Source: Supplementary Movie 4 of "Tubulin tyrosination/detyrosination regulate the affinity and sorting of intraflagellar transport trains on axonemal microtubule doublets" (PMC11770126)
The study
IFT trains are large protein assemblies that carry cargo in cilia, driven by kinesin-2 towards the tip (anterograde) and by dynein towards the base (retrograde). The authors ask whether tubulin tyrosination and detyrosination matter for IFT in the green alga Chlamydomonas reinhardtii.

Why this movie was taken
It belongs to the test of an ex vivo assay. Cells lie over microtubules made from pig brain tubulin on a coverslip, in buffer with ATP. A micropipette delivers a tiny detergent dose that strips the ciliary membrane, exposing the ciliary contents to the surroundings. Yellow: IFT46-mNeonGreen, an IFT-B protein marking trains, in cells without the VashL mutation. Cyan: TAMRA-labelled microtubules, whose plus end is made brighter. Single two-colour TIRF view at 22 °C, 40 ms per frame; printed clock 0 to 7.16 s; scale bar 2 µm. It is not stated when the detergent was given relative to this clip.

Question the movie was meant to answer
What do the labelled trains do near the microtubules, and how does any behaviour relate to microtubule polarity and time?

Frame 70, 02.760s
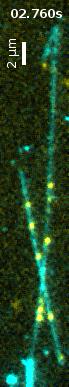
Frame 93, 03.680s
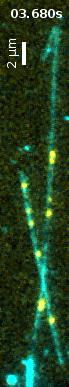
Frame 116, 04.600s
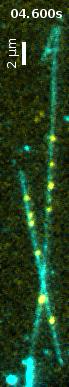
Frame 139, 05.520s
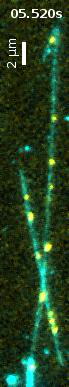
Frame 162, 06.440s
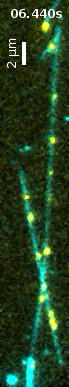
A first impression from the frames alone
Two separate plus-endward particles move at nearly the same slow speed, about 1.05-1.15 µm/s, half that of the minus-endward walkers. Seen: the particle landing ahead of the leader can be joined into one nearly straight plus-endward path through the encounter, about 1.3 µm between 3.44 and 4.68 s (about 1.05 µm/s). The particle landing at 4.64 s moves about 1.3 µm the same way at about 1.1 µm/s before stopping. The notes treated these as one slow run and one fading oddity. Two matching speeds suggest a distinct transport mode rather than diffusion. Inference: kinesin-2 working against inactive or engaged dynein, or a partly disabled kinesin-2, since 1.1 µm/s is below the published anterograde speed cited in the notes. The first path assumes the two particles passed each other, and two cases may match by chance.

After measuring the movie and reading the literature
Ordinary plus-endward trains, already shown in the paper
Two particles do move towards the plus end at about 1 µm/s on average, but one is the paper's own marked example of a normal outward-moving train, the speed lies within its published range, and two particles cannot define a separate mode of transport.

What cannot be tested comes first. No motor is labelled in this movie, there is no motor mutant or ATP control, and there are two plus-endward events on one polarity-marked microtubule. A claim of a distinct transport mode needs all of these.

Anterograde IFT trains walk to the plus end on kinesin-2 and retrograde trains to the minus end on dynein, which is faster in Chlamydomonas. I made kymographs along both microtubules; the saturated plus end of the long one is at the bottom.

The later particle is directed. It runs at 1.16 ± 0.02 µm/s and stops, with edges giving 1.13 and 1.18 and an MSD exponent of 2.0, against 0.2-0.9 for two particles on the short microtubule. 

The earlier particle averages about 1.05 µm/s from end to end, as the first reader wrote, but not steadily: line scatter is four times larger, 6-frame windows span 0.52-2.05 µm/s, and its speed before the meeting depends on the method, 1.30 or 0.87. Passing rather than bouncing is likely, since the merged patch has the length expected for full overlap, but saturation prevents proof and two-spot fits swapped identities.

So the motion is real for 2 of 2 particles, steady for 1 of 2. The interpretation is not supported. Fig. 3A is this clip, and its green arrowhead marks the later particle as anterograde. The paper's ex vivo anterograde speeds, read by eye, have a median near 1.5 and quartiles near 1.0-2.0 µm/s, and retrograde near 2.6. Hence 1.0-1.2 µm/s and 'half the walkers' are both ordinary. Two such particles would match this closely by chance roughly 8-16% of the time. The single plus-endward run measured in another movie went at 3.13 µm/s: 0 of 1, too few to test clustering.

Against my reading: both averages lie below the published median and below purified kinesin-II, 1.62 ± 0.23, so mild slowing is possible. Inactive dynein on these trains is already the paper's model and known in living flagella. Engaged dynein-1 brought kinesin-2 pairs near zero, though those motors differ.

One hint remains: the first particle lingers just after meeting the oncoming train. This is one event, and the leader lost more time passing an immobile particle (about 2.7 frames) than here (about 1). I score the finding low: real, shown in the source, and ordinary.

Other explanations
1. Distinct slow mode (kinesin-2 against engaged dynein, or partly disabled kinesin-2): about 5%. For: both averages are below the median; the end-to-end speeds do match. Against: within published quartiles; uneven A; dynein-1/kinesin-2 pairs had median -28 nm/s, though different motors. Needed test, not possible here: labelled motors, mutants and many events. Inactive dynein on anterograde trains is the normal state (Fig. 2B), so it is not a new mode.

2. A partly diffuses or is loosely bound: about 25% for A. For: windows of 0.52-2.05 µm/s, fading, loss. Against: net 1.3 µm one way. For B, excluded by the MSD.

3. Bounce or identity swap in the encounter: about 7%. For: overlap saturated, brightness not decisive, fits swap. Against: both particles keep direction and roughly speed; patch length fits full overlap.

4. Drift or sliding of the microtubule: under 1%; still spots and opposite walkers share it at the same time.

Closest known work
Nearest: PMC11770126 (opened; the source): same clip, same marked train, same speed range. Left as new: only the unevenness of the unmarked particle, one event.

PMC7652414 (opened): purified Chlamydomonas kinesin-II 1.62 ± 0.23 µm/s; IFT46 anterograde in vivo 2.1-2.3. Same motor, faster, no extracted trains.

PMC5662288 (opened): anterograde 2.1 ± 0.4, retrograde 3.0 ± 0.7 µm/s; dynein as inactive cargo; living flagella.

PMC9545524 (opened): kinesin-2 paired with dynein-1, median near zero; different motors.

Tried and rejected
Two-spot fit through the meeting: identities swap near frame 98, segment speeds from it discarded. Centre and edge tracking of A disagree before the meeting (1.30 against 0.87 µm/s), so no steady A speed is claimed, and an earlier statement that A runs at 1.2-1.3 then 1.4 is dropped as method dependent. Brightness as an identity tag: overlapping values. One leader track started wrongly (residual 0.61 µm), replaced. Not pooled: downward events on the short microtubule (2.05, 2.02, 0.73) and an early one continuing onto it (2.64), because it has no visible bright end; one at the top tip (0.85), because of a branch and possible second landing.

